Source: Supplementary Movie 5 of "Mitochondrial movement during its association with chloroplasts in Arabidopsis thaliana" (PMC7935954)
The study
The authors use confocal laser-scanning microscopy to film mitochondria in protoplasts (cells with the wall removed by enzymes) and in intact leaf cells of Arabidopsis, track them, and measure travel distance, speed and angle changes, with and without drugs against the cytoskeleton.

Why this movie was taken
It belongs to the drug experiments on the cytoskeleton. It shows one leaf mesophyll protoplast treated with cytochalasin B, a drug that disrupts actin filaments; the methods give 50 µM for 1 h before imaging, but the movie's own description does not repeat the dose. The plant carries MTS-Citrine, a yellow fluorescent protein targeted to mitochondria (shown green). Magenta is chlorophyll autofluorescence, marking chloroplasts. Single panel; actin itself is not labelled. Images were taken every 250 ms for about 30 s, with the pinhole opened wider than usual to follow deeper mitochondria. The clock at top right is in seconds, from 0.00 to 29.75. Scale bar 10 µm.

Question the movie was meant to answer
How, if at all, do mitochondria move in a cell treated with an actin-disrupting drug, and where are they relative to the chloroplasts?

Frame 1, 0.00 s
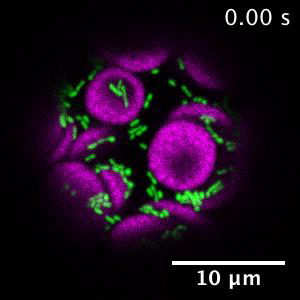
This is a leaf mesophyll protoplast, a wall-less photosynthetic cell whose thin cytoplasm lies between the plasma membrane and a large central vacuole. Chloroplasts crowd that layer, some face-on as discs about 5–6 µm across, others edge-on as lenses near the cell margin, as expected where the focal plane cuts a curved cortex. The mitochondria, marked by MTS-Citrine, are far smaller, mostly short rods and grains.

In plant cells generally, myosin XI motors drive long, directed organelle runs along actin, while microtubules play a lesser role, often in positioning. Mitochondria also sit beside chloroplasts and peroxisomes, which helps photorespiratory metabolites pass between them. Cytochalasin B should remove the actin tracks, so the test is what movement remains: directed travel, local jiggling or none.

At the start, mitochondria are unevenly spread. Many pack into clusters in the clefts between chloroplasts or line their edges, some overlie chloroplast faces, and a few lie alone in the gaps. Most are separate, but one thin tubule ends in a swollen tip. The clustering could reflect lost actin-based dispersal, tethering to chloroplasts or simple crowding; without an untreated cell or an actin label, this frame cannot decide, and it says nothing yet about motion.

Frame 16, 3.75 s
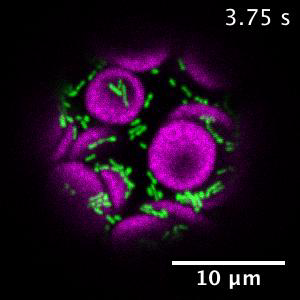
Over these 3.75 s the mitochondria essentially hold their places, with no directed run and only local jiggling. The lone rods in the gaps keep their positions to within a few tenths of a micrometre. One small grain near the upper chloroplasts tilts slightly, and members of the packed groups shift against one another without leaving. The tubule with the swollen tip neither extends nor retracts.

In untreated Arabidopsis mesophyll, mitochondria average about half a micrometre per second (PMC13012880), enough to go nearly 2 µm in this time if they kept going. In the study's companion movie of an untreated protoplast, however, only a few mitochondria travel more than a micrometre within a window this short. The absence of runs so far therefore fits loss of usable actin tracks but is only suggestive. The remaining wobble is probably thermal motion in crowded cytoplasm, perhaps limited by tethers, although residual motor activity cannot be excluded.

The chloroplasts also stay put, so mitochondria keep the same chloroplast neighbours. That persistence fits either physical attachment or simple immobility, which a few seconds cannot separate.

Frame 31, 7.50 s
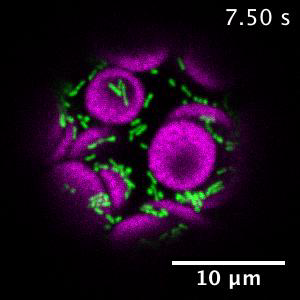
The mitochondria remain confined: after 7.5 s they still show no directed run, and their small displacements do not add up to net travel. What motion there is consists of neighbours turning against each other. In the group below the large face-on chloroplast, the short rods shift and re-angle within the same patch. In the cleft between the two face-on chloroplasts, the stacked rods separate slightly, with the lowest turning more upright. The dense cluster on the lower-left chloroplast stays intact.

Lone rods lying in the gaps, with no chloroplast touching them in this plane, are just as still as those against chloroplasts. Chloroplast tethering alone therefore probably does not explain the immobility. A general loss of actin-based transport fits better, with thermal jostling in crowded cytoplasm left over, although contacts with the ER, the cortex or chloroplasts out of focus could also hold them. No clear fission or fusion is visible, so cluster membership appears stable.

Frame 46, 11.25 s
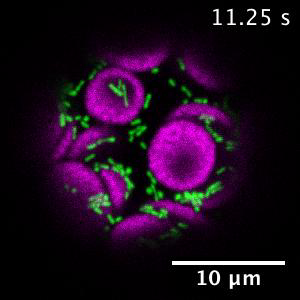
The mitochondria are still caged: they turn on the spot but do not travel. On the outer side of the large face-on chloroplast, a lone short rod swings to a steeper angle. Another, just above the neighbouring curved chloroplast, levels out by about 10°, yet both keep their positions to within a few tenths of a micrometre. Turning can still change who touches whom. Near the cell margin beside the upper face-on chloroplast, one small mitochondrion swings away from its inner neighbours and, at about 10–11 s, closes the dark gap to the one on its outer side. This is a new contact, not proof of fusion. The tubule and the other packed clusters keep their arrangement, and the chloroplasts stay still.

Rotation without net travel is what thermal motion would give a small rod held at one point or enclosed in a tight pocket. As a rough estimate, a micrometre-long rod free in water would wander a few micrometres in 11 s, so these are strongly restrained by dense cytoplasm, ER or other contacts, and losing motor transport alone would not hold them this still. Because thermal jiggling needs no ATP, the movie alone also cannot exclude a cell with failing energy supply; intact chloroplast outlines do not settle that.

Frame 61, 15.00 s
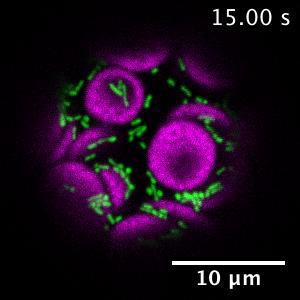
The mitochondria stay caged halfway through the movie, and one of them now shows that it can turn both ways. The short rod above the curved chloroplast, which had levelled out by 11.25 s, eases back over the next few seconds and is clearly tilted again at 15 s, with its centre hardly displaced. The swing is only about 10°. A small reversible swing like this is what thermal jostling within a small pocket would produce. A motor pulling along a track should instead have carried the rod away, though brief, weak tugs could still be hidden in the wobble.

Elsewhere little changes. The two mitochondria that came into contact near the cell margin stay together as a short bar with a narrow waist. In other work on plants, such side-by-side contact lasts about 20 s before contents are exchanged (PMC8136767), so a few seconds of touching is not evidence of fusion. The two faint grains on the lower-left chloroplast also look almost joined, but mitochondria drifting through the focal depth could give that appearance. The packed clusters, the tubule with its swollen tip and the lone rods keep their places and their chloroplast neighbours. After 15 s without a single directed run, a mere pause between runs becomes a less likely explanation for so many mitochondria at once.

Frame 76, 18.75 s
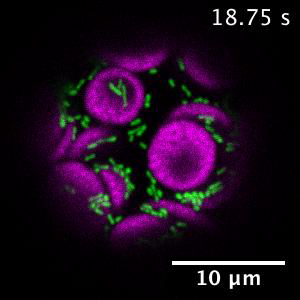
The mitochondria keep turning inside their pockets without leaving them. The short rod above the curved chloroplast, tilted at 15 s, lies nearly level again, a second reversal that further supports undirected jostling over a sustained pull. The rod beside the upper face-on chloroplast swings about 10° towards upright. In the upper gap a lone grain stands steeper, and a faint rod near the lower cell margin swings level, each shifting only a few tenths of a micrometre.

The packed clusters and the forked group over the upper face-on chloroplast also hold together, so each mitochondrion keeps nearly the same neighbours. Metabolite exchange with an adjacent chloroplast need not suffer, because small molecules diffuse across such gaps in milliseconds. What is probably lost is mixing: in other work on plants, motility brings separate mitochondria together for encounters and transient fusion, through which they share proteins and DNA (PMC8136767). Here the only new contact seen so far is between two mitochondria already side by side near the cell margin, and they remain touching without clear fusion; the lone ones in the gaps meet nobody.

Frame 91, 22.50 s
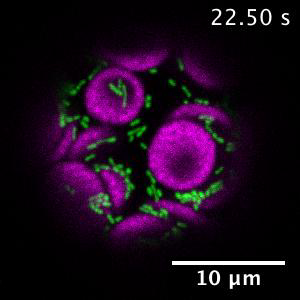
The mitochondria are still jostling in place, and a second rod now reverses its turn. The rod beside the upper face-on chloroplast goes on to stand almost upright at about 20 s, then starts to lean back, with its centre moved by only about 0.1 µm. The lone grain in the upper gap that stood steeper at 18.75 s has also swung back, though its nearly round shape makes its angle less certain. Reversible turning is therefore not a quirk of the rod above the curved chloroplast, which stays near level this time. The short rod on the outer side of the large face-on chloroplast behaves differently: it has shifted by only about 0.2 µm since the start, but keeps turning in the same sense. The packed clusters and the tubule hold their form. Mitochondria along that chloroplast's outer edge now look more like a continuous chain, but overlap or a change in depth could explain this, so fusion is not shown.

Lone mitochondria also do not drift together, so no bulk flow is carrying them. In plant cells generally, myosin moving along actin also drives cytoplasmic streaming, which sweeps along even organelles without motors; losing actin would probably remove both kinds of transport. The chloroplasts' stillness adds little, since they normally move slowly.

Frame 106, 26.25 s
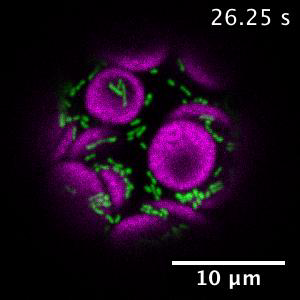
The mitochondria remain trapped, and for most of them the range does not widen with time. Lone grains in the upper gap still lie within about 0.1 µm of their starting places. Free diffusion over a sevenfold longer interval would spread them about 2.6 times as far, whereas their wandering has levelled off, which fits a cage or tether better than slow free diffusion. One exception is the short rod on the outer side of the large chloroplast, which has kept steepening in one sense and crept about 0.3 µm. A loose cage, slow rotational diffusion or a weak pull could each explain it.

Inside the clusters, mitochondria still have some play. Below and beside the large face-on chloroplast, the small group splays into a crossed shape as one rod turns outward, yet none leaves. The rod beside the upper face-on chloroplast leans over. In the V-shaped pair between the lower-left chloroplast and its neighbour at the lower margin, the inner rod begins to swing steeply up while its partner stays put. The arc of mitochondria around the small edge-on chloroplast is thinning at one point, where a gap begins to open. Neighbours are therefore probably packed loosely rather than glued rigidly or fused. Chloroplasts hold their places, so most mitochondrial neighbours persist without any sign of directed transport.

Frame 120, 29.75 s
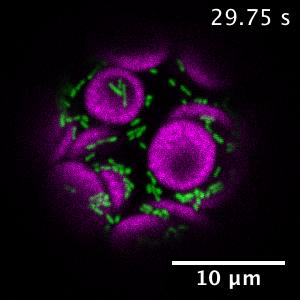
The mitochondria end the movie as they began, confined and turning in place, with no directed run in about 30 s. The stacked rods in the cleft between the two face-on chloroplasts swing from splayed to nearly parallel by about 28 s, yet stay in the same patch. The inner rod of the V-shaped pair at the lower margin goes on steepening. Around the small edge-on chloroplast, the gap already opening in the arc becomes complete by about 28 s, leaving an upper and a lower group, both still against it. A gap is also open between rods along the large chloroplast's upper outer edge, where the chain had looked continuous at 22.5 s. Such chains therefore probably consist of separate mitochondria that touch or overlap, not fused ones.

Most mitochondria keep their chloroplast neighbours, but lone ones are just as immobile, so persistent proximity does not prove tethering. In the study's companion movie of an untreated protoplast, more than a third of the mitochondria that can be followed for 10 s stray over a micrometre; here none does. In Arabidopsis root hairs, cytochalasin D likewise replaced linear movement with wiggling or immobility (PMC2694364). The movie thus fits actin-dependent transport being lost, leaving mainly caged thermal motion. Attributing that firmly to actin still needs replicate cells, an actin label and evidence that this cell remained energised.

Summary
In plant cells generally, myosin motors carry mitochondria along actin and drive cytoplasmic streaming; cytochalasin B should remove those tracks. In this treated mesophyll protoplast, small separate mitochondria lie among chloroplasts in the thin cytoplasm around the vacuole, many in clusters and some alone. From 0 to 29.75 s, none that can be followed makes a directed run or strays as far as a micrometre, and lone ones stay within a few tenths of a micrometre. They turn in place instead: the short rod above the curved chloroplast levels by 11.25 s, tilts by 15 s and is nearly level again by 18.75 s, and the rod beside the upper face-on chloroplast stands upright near 20 s and leans back. Cluster members shift against one another without dispersing. At about 10–11 s two neighbours near the cell margin come into contact and stay touching; between about 22 and 28 s the arc around the small edge-on chloroplast opens a gap; by 28 s the rods between the face-on chloroplasts become nearly parallel. Chloroplasts hold their positions, so most neighbour relations persist. The likely remainder is thermal motion within a crowded or tethering cytoplasm, without obvious streaming; weak motor tugs remain possible.

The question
Mitochondria here wobble and rotate but do not travel: comparing 0, 7.50, 15.00, 22.50 and 29.75 s shows nearly the same arrangement throughout. In the study's companion movie of an untreated protoplast, more than a third of those followed for 10 s move over a micrometre, so the arrest is not how such cells normally look. The wobble is nonetheless real, because mitochondria in the study's fixed cell keep much steadier centres. Many mitochondria lie in clefts between chloroplasts, along their edges or over their faces, and most keep those neighbours. Others sit in gaps, apart from any chloroplast in this plane, and are just as confined. The movie therefore answers clearly how mitochondria move and where they lie in this one cell. It answers only partly why: one treated cell against one untreated cell, without an actin label or a test of energy status, cannot prove that actin loss caused the arrest, nor that chloroplasts tether mitochondria.

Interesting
First, lone mitochondria are held far more tightly than free diffusion in water would allow. ER, cortical contacts or dense cytoplasm might cage them; for most, wandering levels off, so confinement is fairly certain, its cause unknown. One exception is the short rod on the outer side of the large chloroplast, which turns by nearly 50°, mostly one way, and creeps about 0.35 µm in 30 s. Slow rotational diffusion or a weak pull could do this. Tracking more cells, with ER labelled and ATP depleted, would separate cages from residual active motion.

Second, a forked mitochondrial group stays over the chlorophyll-poor centre of the upper face-on chloroplast throughout. It might occupy a surface hollow, but I am unsure: the large chloroplast also has a dim centre without mitochondria, and the open pinhole blurs depth. Three-dimensional imaging with a chloroplast-envelope marker, or electron microscopy, could resolve this.

Third, the thin tubule with a swollen tip persists for about 30 s without visibly dividing or retracting. It might be a stalled division or simply touching mitochondria; confidence is low. Photoconverting a matrix protein at one end would test continuity, and labelled DRP3 would test whether division machinery sits at the narrow part.

